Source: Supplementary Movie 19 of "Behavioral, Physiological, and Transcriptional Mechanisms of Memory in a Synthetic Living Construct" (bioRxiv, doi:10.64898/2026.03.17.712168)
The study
Basal Xenobots are self-propelled, ciliated, nerve-free tissue bodies that form from Xenopus laevis embryonic ectodermal explants (animal caps), with no sculpting or scaffold. The authors expose them briefly to chemicals and examine movement, fluid flow, gene expression and calcium.

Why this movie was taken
It follows calcium in one representative day-7 Xenobot around a 15 min exposure to Xenopus embryo extract (homogenised stage 8/9 embryos). All cells come from embryos injected with mRNA for the calcium sensor GCaMP6s (green, brighter when calcium rises). The Xenobot sits unembedded in an agarose chamber, is imaged by confocal microscopy through the glass bottom, and receives the stimulus from above. Four panels play side by side: (i) before, (ii) during extract, (iii) 3 hours and (iv) 24 hours after the stimulus, which was removed with five washes. Images were taken about every 10 s, in recordings of about 15 min. Each panel has its own clock; the clocks do not agree in the last frame, so some panels may restart. Scale bars 100 µm.

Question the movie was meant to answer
Does calcium activity across the Xenobot differ among the four recordings, and if so how and in which cells?

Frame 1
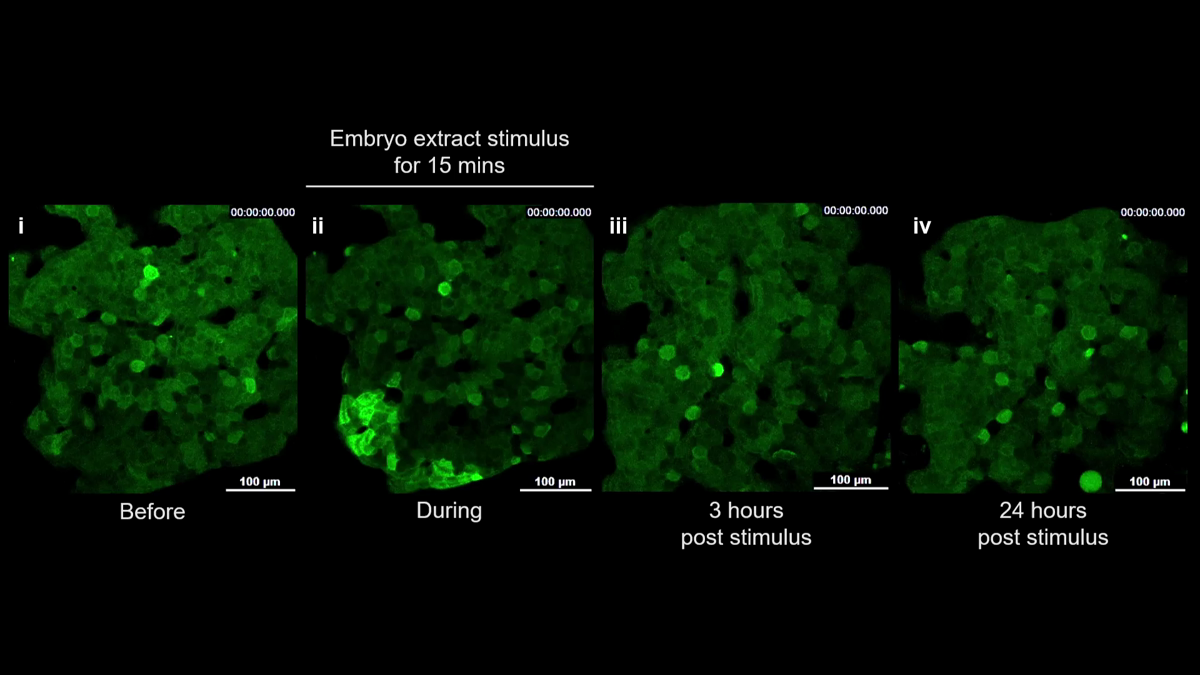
The Xenobot is a nerve-free body whose outer tissue resembles *Xenopus* embryonic skin. In that skin, mucus-secreting cells form most of the sheet, and multiciliated cells, ionocytes and small secretory cells sit among them; cilia drive swimming and fluid flow. Without neurons, its cells must sense chemicals themselves, typically through receptors or channels that raise cytosolic calcium by release from the ER or entry from outside, and may pass the signal on through gap junctions or secreted ATP. GCaMP6s reports that calcium, and the experiment asks whether embryo extract changes it, and for how long.

Before the stimulus, the tissue is mostly quiet: a dim sheet with scattered single bright cells, often small and rounded. They could be a distinct cell type with higher calcium or cells that inherited more sensor; one frame cannot separate these.

As the extract recording opens, a contiguous patch of cells at one lateral margin and along the adjoining lower edge is strongly bright, while most of the interior stays dim. That margin was dim before, so a calcium rise is likelier than uneven expression. The extract, added from above, probably reaches this underside first around the edge, though mechanical disturbance is possible. At 3 and 24 hours no such patch is present, only scattered bright cells.

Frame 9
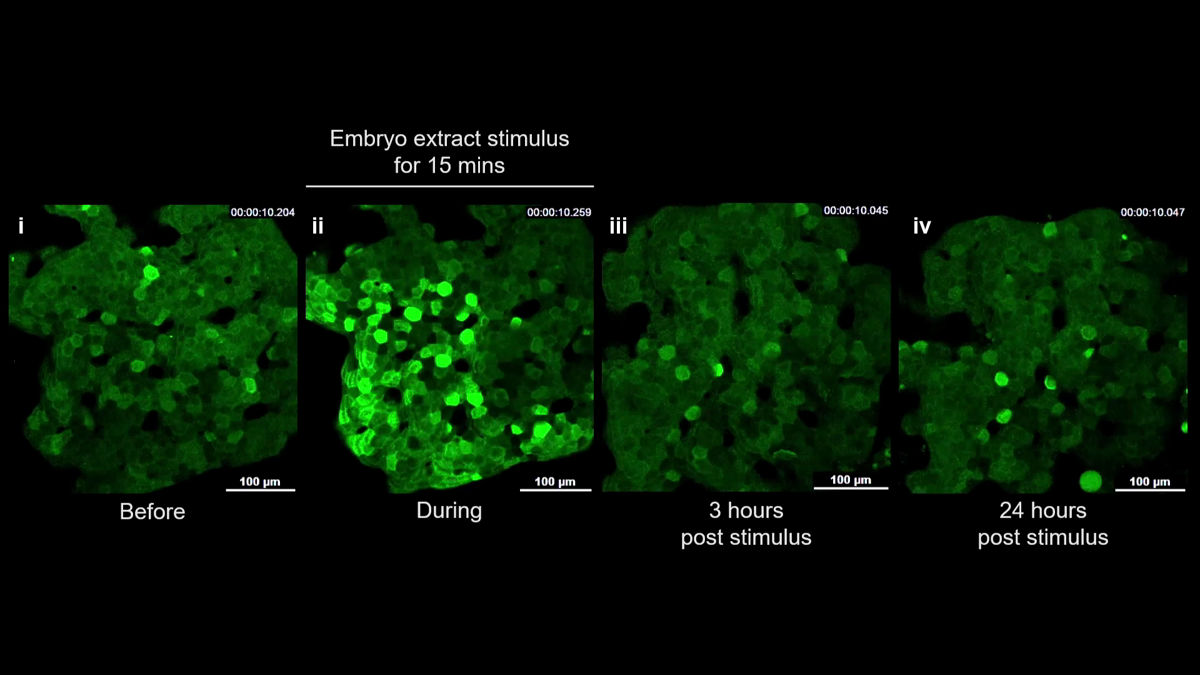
The calcium rise is sweeping inward through the Xenobot under extract: within one 10 s imaging interval it goes from the marginal patch to about half the visible tissue, while most of the far side and the upper region stay dim. The boundary advances roughly 130 to 170 µm, so at about 13 µm/s or more. Injury waves passing from cell to cell in *Xenopus* embryos are slower, about 2 to 7 µm/s (PMC10794468), although the fastest waves in other tissues reach 10 to 30 µm/s (PMC12153901). Extract spreading beneath the body would therefore fit well. *Xenopus* embryo lysate itself carries ATP and UTP, which embryonic frog skin senses through P2Y2 receptors (PMC12516192), so nucleotides are a likely active ingredient.

Cells respond unequally. The strongest signal comes from scattered compact cells, several of them already slightly brighter at rest, while the surrounding sheet rises moderately and some cells remain dark. Those compact cells may be a more sensitive type, though extra sensor would also exaggerate their response.

Before stimulation little changes. At 3 and 24 hours, isolated cells brighten or fade without recruiting neighbours, so the spreading response is specific to the extract recording so far.

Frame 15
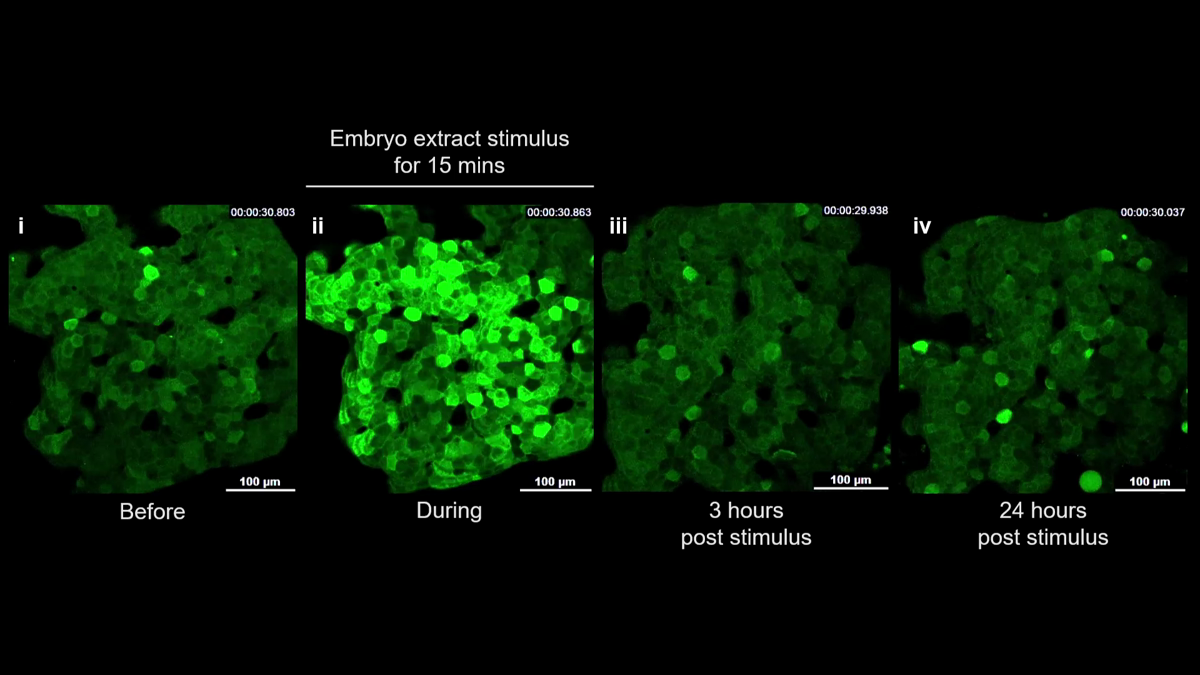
The calcium response is now recruiting nearly all of the Xenobot's visible tissue, from about half to almost nine-tenths, with only the upper far corner still dim. Toward the upper edge the front gains only about 55 µm in the first 10 s, far less than in its first jump, but toward the far side outlying cells light more than 100 µm ahead in the same time. The advance is thus uneven rather than uniformly slowing, as could happen if an agent seeps beneath an irregular body.

Scattered compact cells light before the sheet around them: on the far side they are bright at 20 s among dim neighbours, which follow by 30 s. Such isolated leaders favour an extracellular signal, either extract or released ATP, over gap-junction relay alone, and strengthen the idea that these cells are more sensitive. Several also stay bright while the first-lit lateral margin fades, so their calcium is probably cleared more slowly, though saturated signal could hide a decline.

In the other recordings single cells still flicker independently, including a few new ones at 3 and 24 hours, so individual excitability persists without a tissue-wide wave.

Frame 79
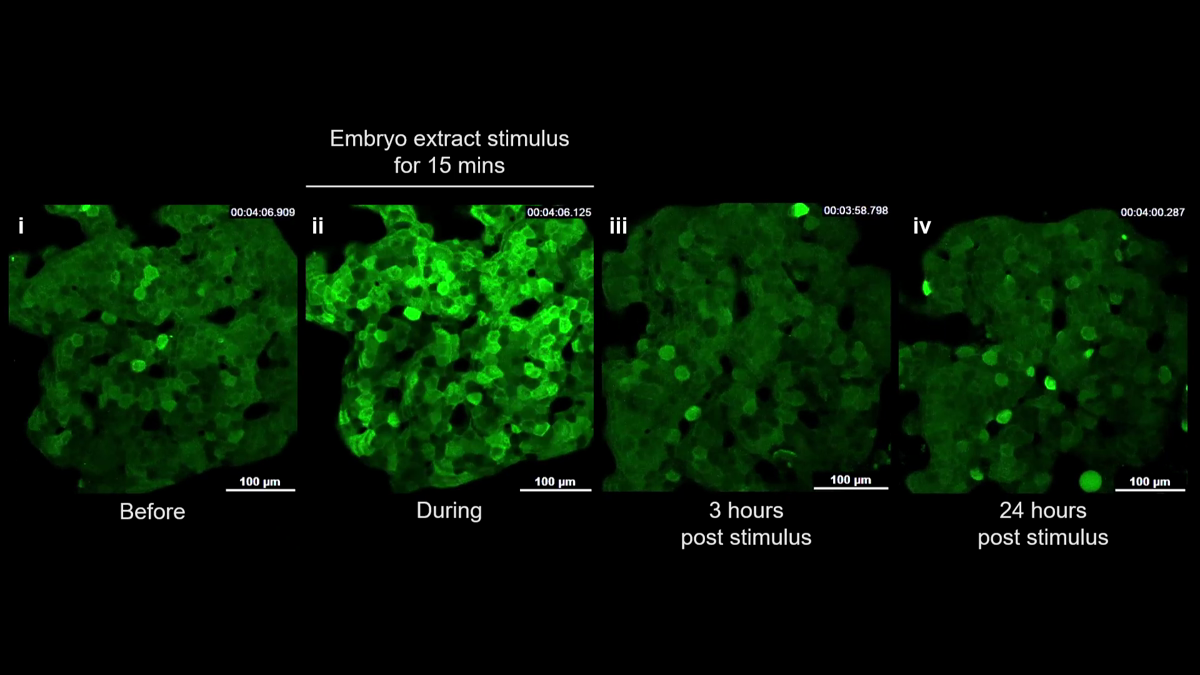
The Xenobot has moved from a travelling calcium wave to a sustained, uneven response. By about 0:50 the last dim corner has been recruited, and the tissue as a whole peaks near 0:40. The signal then eases over the next minute or so, yet at 4:06 most of the tissue still sits well above its pre-stimulus level. With extract still present, a likely explanation is initial release from the ER followed by entry across the plasma membrane, though repeated release would also fit.

Cells no longer act together: groups on the far side fade, while cells on the first-lit lateral margin brighten again near 2:20, so they had not simply desensitised. Many compact cells that led the response have dimmed, while a few stay intense. One in the far half is already pulsing, re-firing roughly every 20 to 60 s, which points to repeated release in at least some cells. My suggestion that compact cells generally clear calcium more slowly was therefore too broad.

The other recordings show only isolated events. Before stimulus, a bright pair fades as other cells light; at 3 hours, one edge cell flares at 1:00, fades over two minutes and flares again near 3:45; at 24 hours, changing sets of compact cells flash, apparently most often here, without a wave.

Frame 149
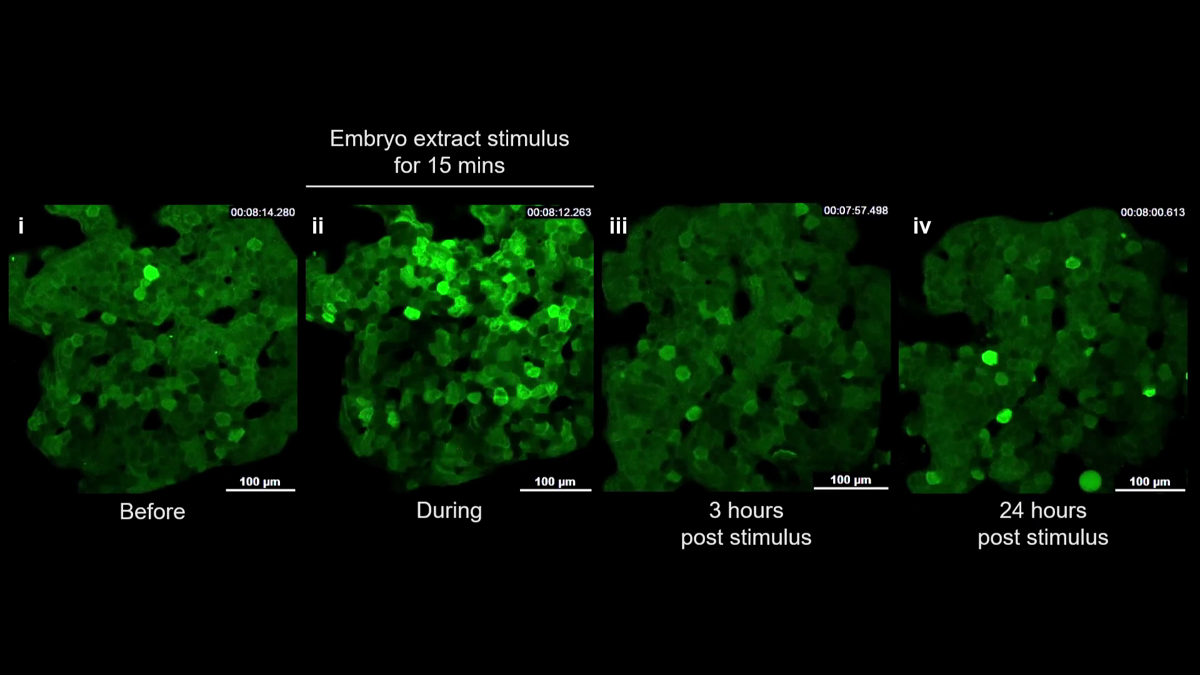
The Xenobot is adapting to the extract, and its shared calcium elevation is breaking up into local, cell-by-cell activity. From 4 to 8 min the sheet dims gradually, with no front. The lower tissue falls furthest, to roughly its pre-stimulus brightness, while many upper cells and parts of the first-lit lateral margin stay high. Because the lower edge also lit early, duration does not simply follow order of recruitment.

Small groups still light and fade out of step, such as a cluster near that margin around 5:28 and a pair there near 7:31, and one compact cell in the far half keeps firing about every 20 to 60 s. This suggests repeated release from refilled ER stores within a falling average. Extract is nominally still present, so receptor desensitisation, calcium pumping or breakdown of the active ligand could explain the decline. Bleaching is an unlikely cause: the other three sheets hold or brighten slightly over the same time, if they were imaged alike, and bleaching would not produce such patchiness or new flashes.

Elsewhere, activity stays isolated: one cell of the pre-stimulus pair brightens again, the 3 h edge cell has faded, and different cells flash at 24 h.

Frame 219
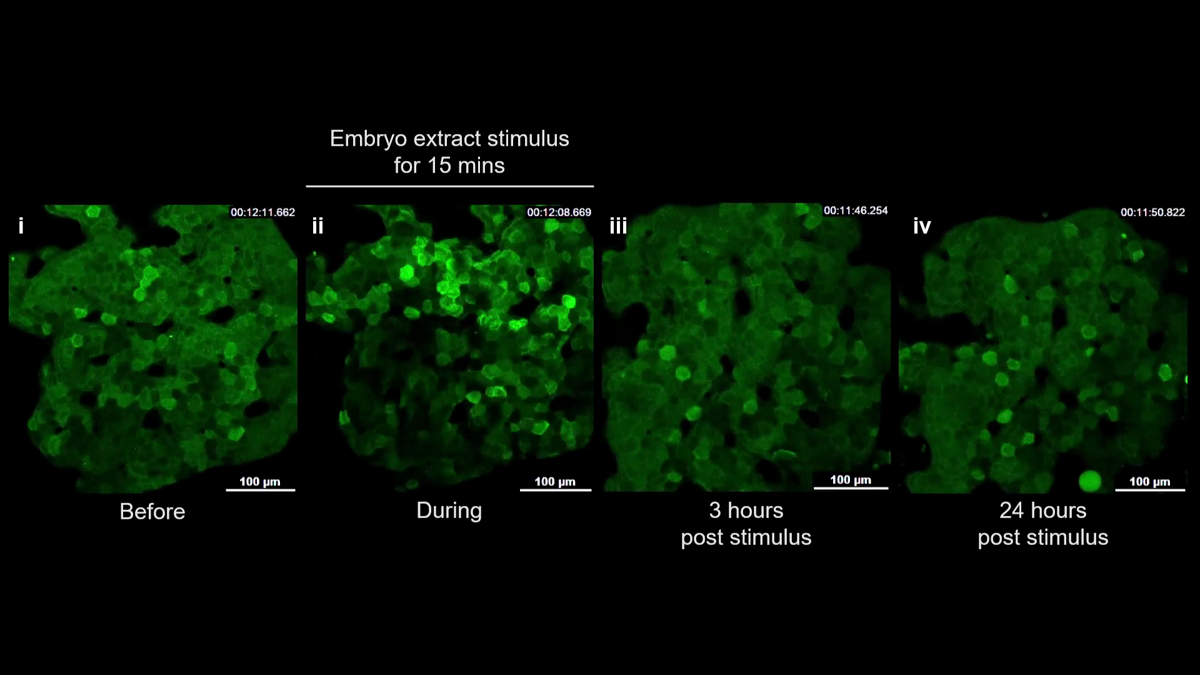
The Xenobot's shared calcium response is now largely collapsing, leaving a band of active cells across its upper tissue. Between 8 and 12 min the lower half darkens below its level in the pre-stimulus recording, and much of the first-lit lateral margin follows. This need not be a calcium undershoot: the not-yet-recruited tissue was already at least a third dimmer when the extract recording opened, and the lower interior has only fallen back to about that opening level. Bleaching is unlikely, since the other sheets do not dim.

Cells in the upper band still fire separately: a margin pair flares near 10:05, dims, and one cell is bright again at 12:08, while a long-lit compact cell fades.

Before the stimulus, the familiar pair dims and re-brightens near 10:49, showing that repeated transients need no extract.

At 3 hours the Xenobot is not limited to single cells. From about 10:26 many adjoining cells, including ordinary sheet cells, rise along one upper lateral arm and down beside the notch in its margin. The rise covers some 9,000 to 10,000 µm², a few per cent of the visible tissue, and fades over about a minute. A local trigger with coupling or secreted ATP could recruit them, so the tissue can still pass a signal between neighbours. At 24 hours different compact cells keep flashing without recruiting the sheet.

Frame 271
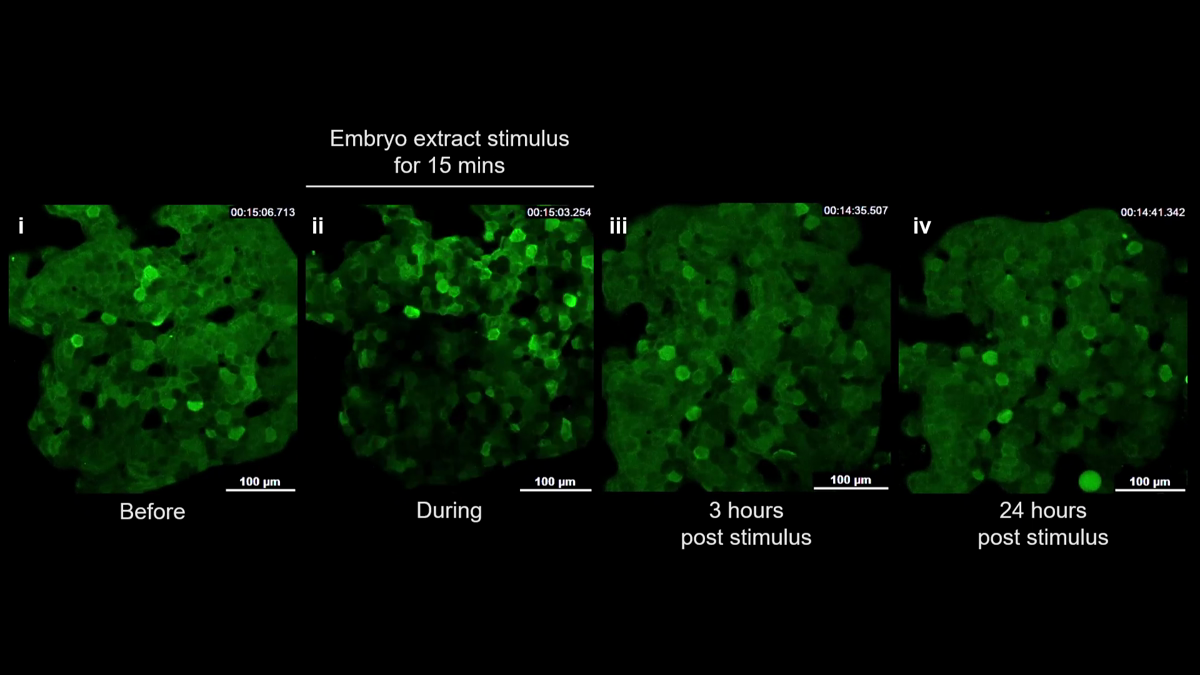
The Xenobot is ending its extract exposure with the shared calcium rise nearly spent, leaving separate cells firing over a falling background. The upper band fades without a front, yet one rounded cell there is intense from about 13:20 to 14:11 and, after a dip and brief recovery, dim by 14:52. A compact cell below it brightens near 13:00, dims, then brightens again at 15:03, as does a margin cell bright at 12:08. These repeats fit ER release and refilling in individual cells, with adaptation of the common response. The lower tissue stays dark, but a few cells there still brighten briefly around 14:10, so it is not wholly unresponsive.

Before stimulus, the familiar pair brightens again. At 3 hours, single cells flash briefly near 12:36 and 13:06; at 24 hours, several compact cells flash between 12:20 and 13:11, then fade.

Only the extract recording shows a tissue-wide wave; by 3 hours the sheet has returned to an even baseline. Counting clear flashes over a similar visible area gives about 120 before stimulus, 50 at 3 hours and 190 at 24 hours. Single-cell firing is thus suppressed at 3 hours and more frequent at 24 hours, but one Xenobot cannot establish lasting sensitisation.

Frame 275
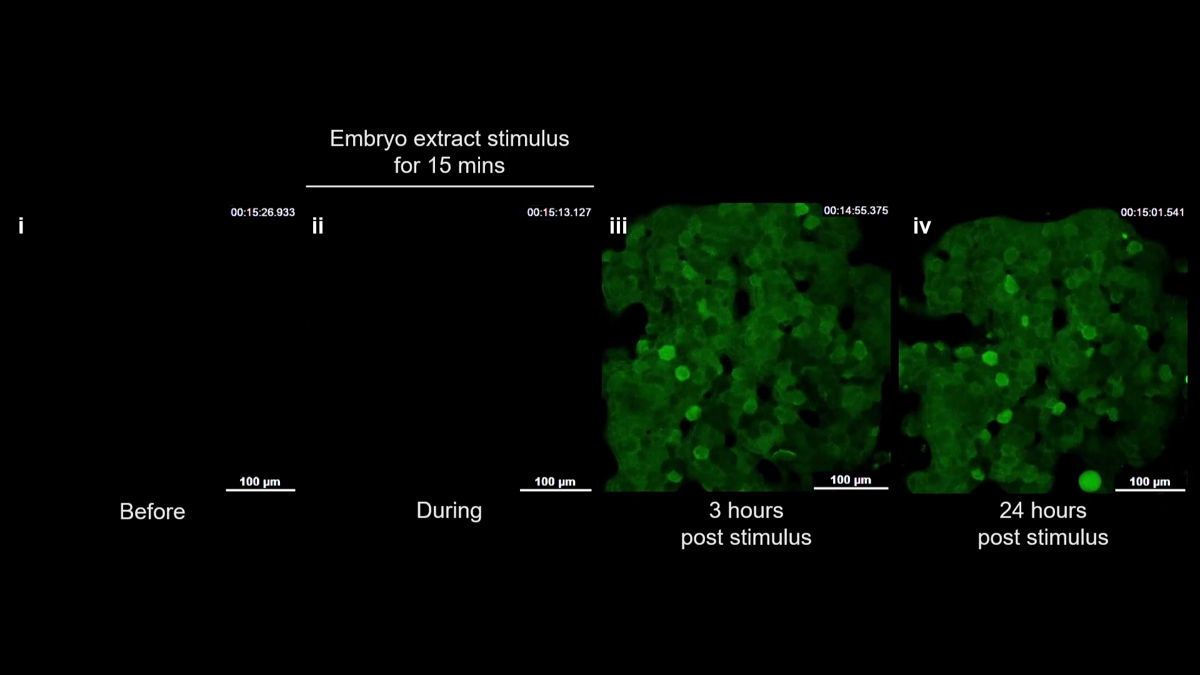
The Xenobot's last observable activity is again that of single cells. Before the stimulus, one lower cell bright at 15:06 fades within about 10 s while the lower cell of the familiar pair brightens slightly. The fading cell's straight upper edge is most likely the wall it shares with a neighbour: the two together make one rounded outline, perhaps sisters from a recent division. The upper partner fired alone near 4:17 and the lower one alone here, so even such close neighbours do not share their calcium rise.

At 3 hours the same few cells hold steady. At 24 hours, one compact cell below the centre brightens at 14:51 and dims by 15:01 as another in the upper tissue brightens, and the surrounding sheet stays unrecruited. Such short, uncoordinated transients fit calcium release and clearance within individual cells.

The first two recordings have ended, so their blackness is not calcium loss. Extract recording stops before washout is shown, so the decline occurred under nominal exposure; recovery is inferred from the 3 h recording. The clearest difference remains the extract's tissue-wide wave, while any cell-type difference needs identity markers.

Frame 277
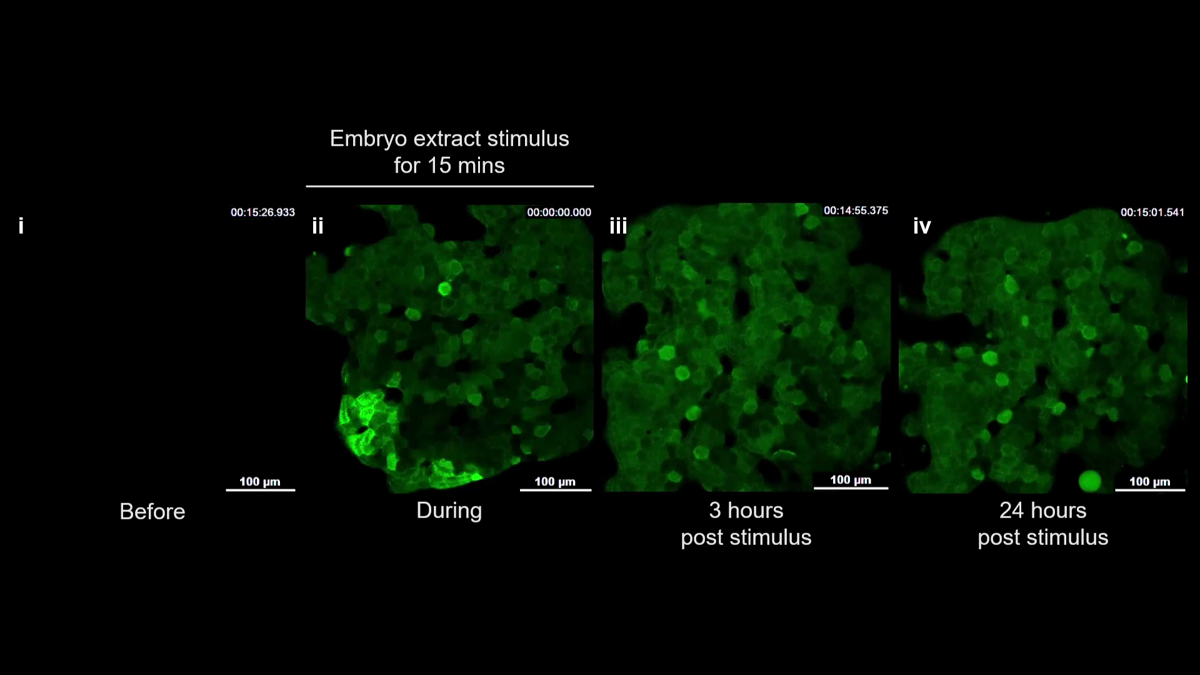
The extract recording has restarted at zero, so the bright lateral margin is the onset of the same calcium wave shown again, not a second response of the Xenobot. The 3 h and 24 h recordings do not advance between these frames and add no new activity.

Beside those later states, the replay shows how local the response is at first: neighbouring margin cells share a strong calcium rise, while most of the sheet is unrecruited and only a few compact cells are bright. That fits a signal arriving at or starting from the margin, but does not separate extract spread from relay between cells. The patch's inner edge follows cell outlines and a tissue gap, so it marks which cells have responded.

The lower interior is already very dim at onset, about as dim as at 12 min, so its late darkness looks like a return to this level and not a calcium undershoot. Why the unrecruited sheet is dimmer here than before the stimulus, by a shift of focus or by a real fall in calcium, cannot be told.

